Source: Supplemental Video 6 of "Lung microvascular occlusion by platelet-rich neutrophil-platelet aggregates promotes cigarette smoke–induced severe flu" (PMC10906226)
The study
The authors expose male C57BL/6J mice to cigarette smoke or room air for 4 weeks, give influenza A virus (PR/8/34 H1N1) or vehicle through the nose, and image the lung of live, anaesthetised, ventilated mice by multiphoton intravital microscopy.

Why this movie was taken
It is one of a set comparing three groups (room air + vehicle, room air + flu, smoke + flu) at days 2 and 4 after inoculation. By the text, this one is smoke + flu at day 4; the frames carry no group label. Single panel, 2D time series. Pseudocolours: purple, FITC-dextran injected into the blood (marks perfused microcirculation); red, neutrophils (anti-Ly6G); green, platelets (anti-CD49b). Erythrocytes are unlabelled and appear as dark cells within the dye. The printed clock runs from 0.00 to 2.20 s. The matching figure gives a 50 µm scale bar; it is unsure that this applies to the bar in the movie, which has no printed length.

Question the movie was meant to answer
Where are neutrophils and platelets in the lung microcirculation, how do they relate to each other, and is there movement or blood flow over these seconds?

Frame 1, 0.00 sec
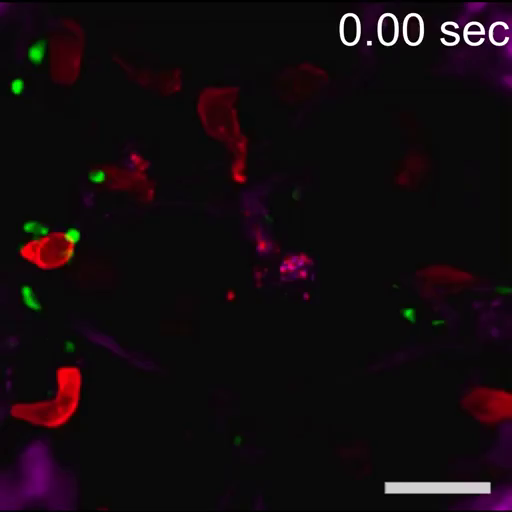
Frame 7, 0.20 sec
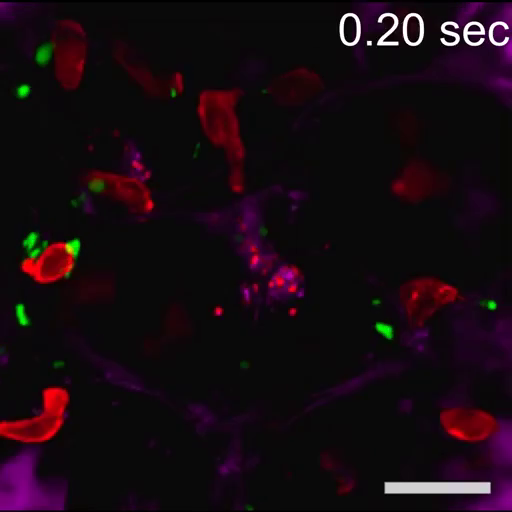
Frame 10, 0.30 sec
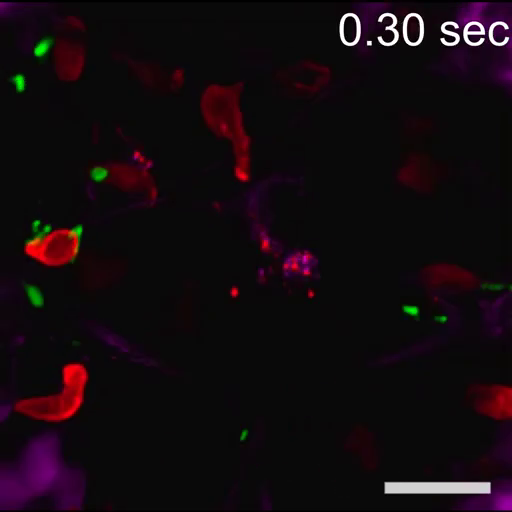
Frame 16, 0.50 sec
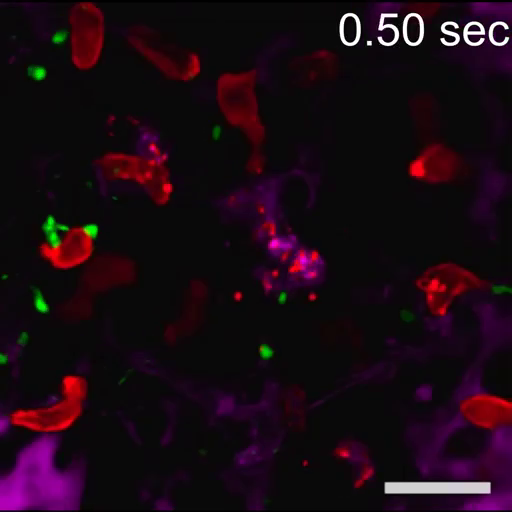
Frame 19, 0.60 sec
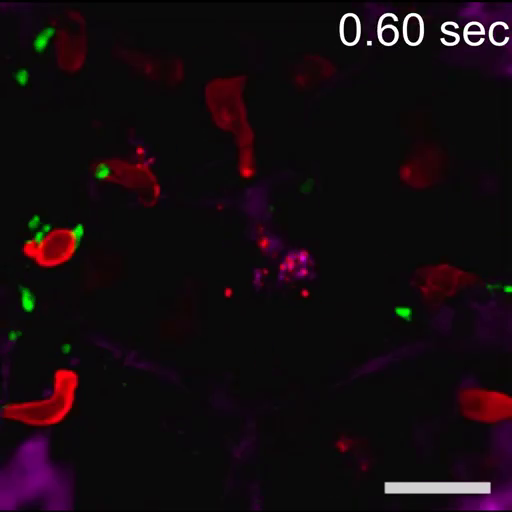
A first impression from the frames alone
Platelets beside several neutrophils seem to lie on the same depth side of their cells. Seen: when the topmost, upper-left and right-hand neutrophils are brightest or most speckled (0.90 and 1.80 sec, partly 0.50 and 1.40), their nearby platelets dim or vanish. When those neutrophils dim or soften (0.00, 0.30, 0.60, 1.00, 1.50, 1.90 sec), the platelets return. The brightest neutrophil's platelets also blur at 1.80 sec and resolve best in the opposite planes. The notes treat each case as a depth artefact, but the shared sign across four cells is a pattern. Yet platelets around the lower capillaries are seen best in the plane where these partners fade, so the label reaches both depths. Inference: platelets may attach to one face of retained neutrophils, such as the upstream, uropod or pleural-facing side. Alternatively, a superficial vessel layer may hold platelets above a deeper neutrophil layer.

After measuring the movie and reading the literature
No shared platelet side shown on neutrophils
As the moving lung passes through the microscope's focus, platelets and neutrophils at different depths fade in turn; three of the four neutrophils pointed out do look opposite to their main platelets, but the fourth does not, one of the three also has a platelet on its other side, and no common side could be shown in this movie or in the one sister movie scored.

As the ventilated lung moves, a thin two-photon section cuts different depths of the same cells. The first reader saw platelets beside four neutrophils fade when the neutrophils brightened, and proposed a preferred face. The deciding test, a z-stack with flow direction, cannot be run on this movie, so a cell face is untested.

The file holds 21 images, each shown about three times, then replayed. I registered them and ordered them by image content with the four tested areas hidden. One axis carried half of the variance and matched the whole-field order at 0.99. I take it as relative depth; this is inference.

Along it, three of four neutrophils (topmost, upper-left, right-hand) brighten (rho +0.87 to +0.94) while their main platelets fade (-0.64 to -0.84). That is seen. The fourth, brightest cell does not fit: its platelets blur at 1.80 s, as reported, but the cell dims there too, with no negative correlation (+0.18, +0.14). A third platelet by the right-hand cell shows no trend. The upper-left cell has a second neighbouring platelet that is brightest at the opposite end (+0.63), though contact is not proved. The J-shaped cell, marked in Fig. 2C, and its nearest platelet share a sign.

Part of the agreement has a simple source: 13 of 18 red peaks are brightest toward one end, while platelet peaks spread as 6 low, 7 middle, 8 high. Over 14 nearest pairs, seven platelets fall on each side, and the mean offset does not differ from shuffled pairing (p=0.22). Results that lean the other way are the one-sided p of 0.11 and six of ten pairs on the low side within the four cells. The test is weak, so a small or local bias remains possible.

Of three other movies opened, one was scored. Video 5, smoke plus flu at day 2, has both signs (3 and 6 of 9 pairs, p=0.27). Its large aggregate has platelets toward the meshwork end, while the three Video 6 cells have theirs toward the thin-septa end; this counts against a pleural-facing rule only if dye pattern marks depth. A dye focus offset is unlikely, since one 850 nm beam excites all dyes.

The source reports aggregate number, size, crawling and occlusion, with no platelet side in what I read; Videos 10-12 were not opened. Uropod binding is proposed elsewhere, and axial motion artefacts are well described.

Conclusion: the alternation is real in three of four cells and best explained by depth sampling; a shared platelet side is not shown.

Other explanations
1. One preferred neutrophil face (uropod, luminal, upstream), giving a shared depth sign, about 5%. For: 3 of 4 cells; uropod binding is proposed elsewhere. Against: brightest cell, the upper-left cell's second platelet, mixed Video 5. Uropod or upstream preference in itself is untested, because no flow or crawl direction is measured and it need not give a common depth sign.
2. A platelet layer over or under a neutrophil layer, about 8%. For: red is mostly at the high end, and the low-end platelets group at the upper left and right. Against, field-wide: green peaks 6/7/8. A local layer is not excluded.
3. Channel-dependent focus offset, about 1%. Against: one 850 nm two-photon excitation, so one excitation focus (established optics); green peaks at both ends.
4. Real movement or detachment of platelets, about 1%. Against: intensity follows the reconstructed order of non-consecutive images. The repeat after frame 64 is a replay and is no evidence.
5. Pleural-facing side: the three Video 6 cells have main platelets toward the thin-septa end, the large Video 5 aggregate toward the meshwork end. This is against it only if dye pattern marks depth, which is inferred.

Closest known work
Nearest for the artefact: PMC7318612 (opened, passages): axial motion makes structures at different depths change signal in one two-photon plane; same effect, in mouse cortex. PMC7187339 (opened, passages): review of motion artefacts in multiphoton imaging, lung included.
Nearest for the biology: PMC5116072 (opened, passages): inflamed-lung neutrophil-platelet contact; proposes that platelets may use the PSGL-1-rich uropod that protrudes into the lumen; no depth measurement in the passages read.
PMC8632260 (opened, passages): influenza lung intravital imaging, aggregates counted by area; no side in the passages read.
PMC9738100 (opened, passages): platelet-neutrophil complexes counted in cremaster; no side in the passages read.
PMC10906226 (opened, source): same field and aggregates, no axial side reported in what was read.
PMC2772164 and PMC4280847 were tried and are not in the open collection; recalled only, not checked.
Left as new: nothing established.

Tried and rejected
126 frames as independent data: rejected, 21 images replayed. Opposition in all four cells: rejected, 3 of 4. Common side: not shown, 7 of 14 pairs. Field-wide platelet layer: rejected by green 6/7/8. Repeat in Video 5: both signs. Focus offset between dyes: rejected by single excitation and green peaks at both ends.
Limits: axis rank is not micrometres; brightest objects saturate; only translation was corrected; one nearest-partner rule with a 50 px limit, so some paired platelets may not be attached; pairs sharing a cell are not independent; Video 4 pairs and Video 3 not scored.

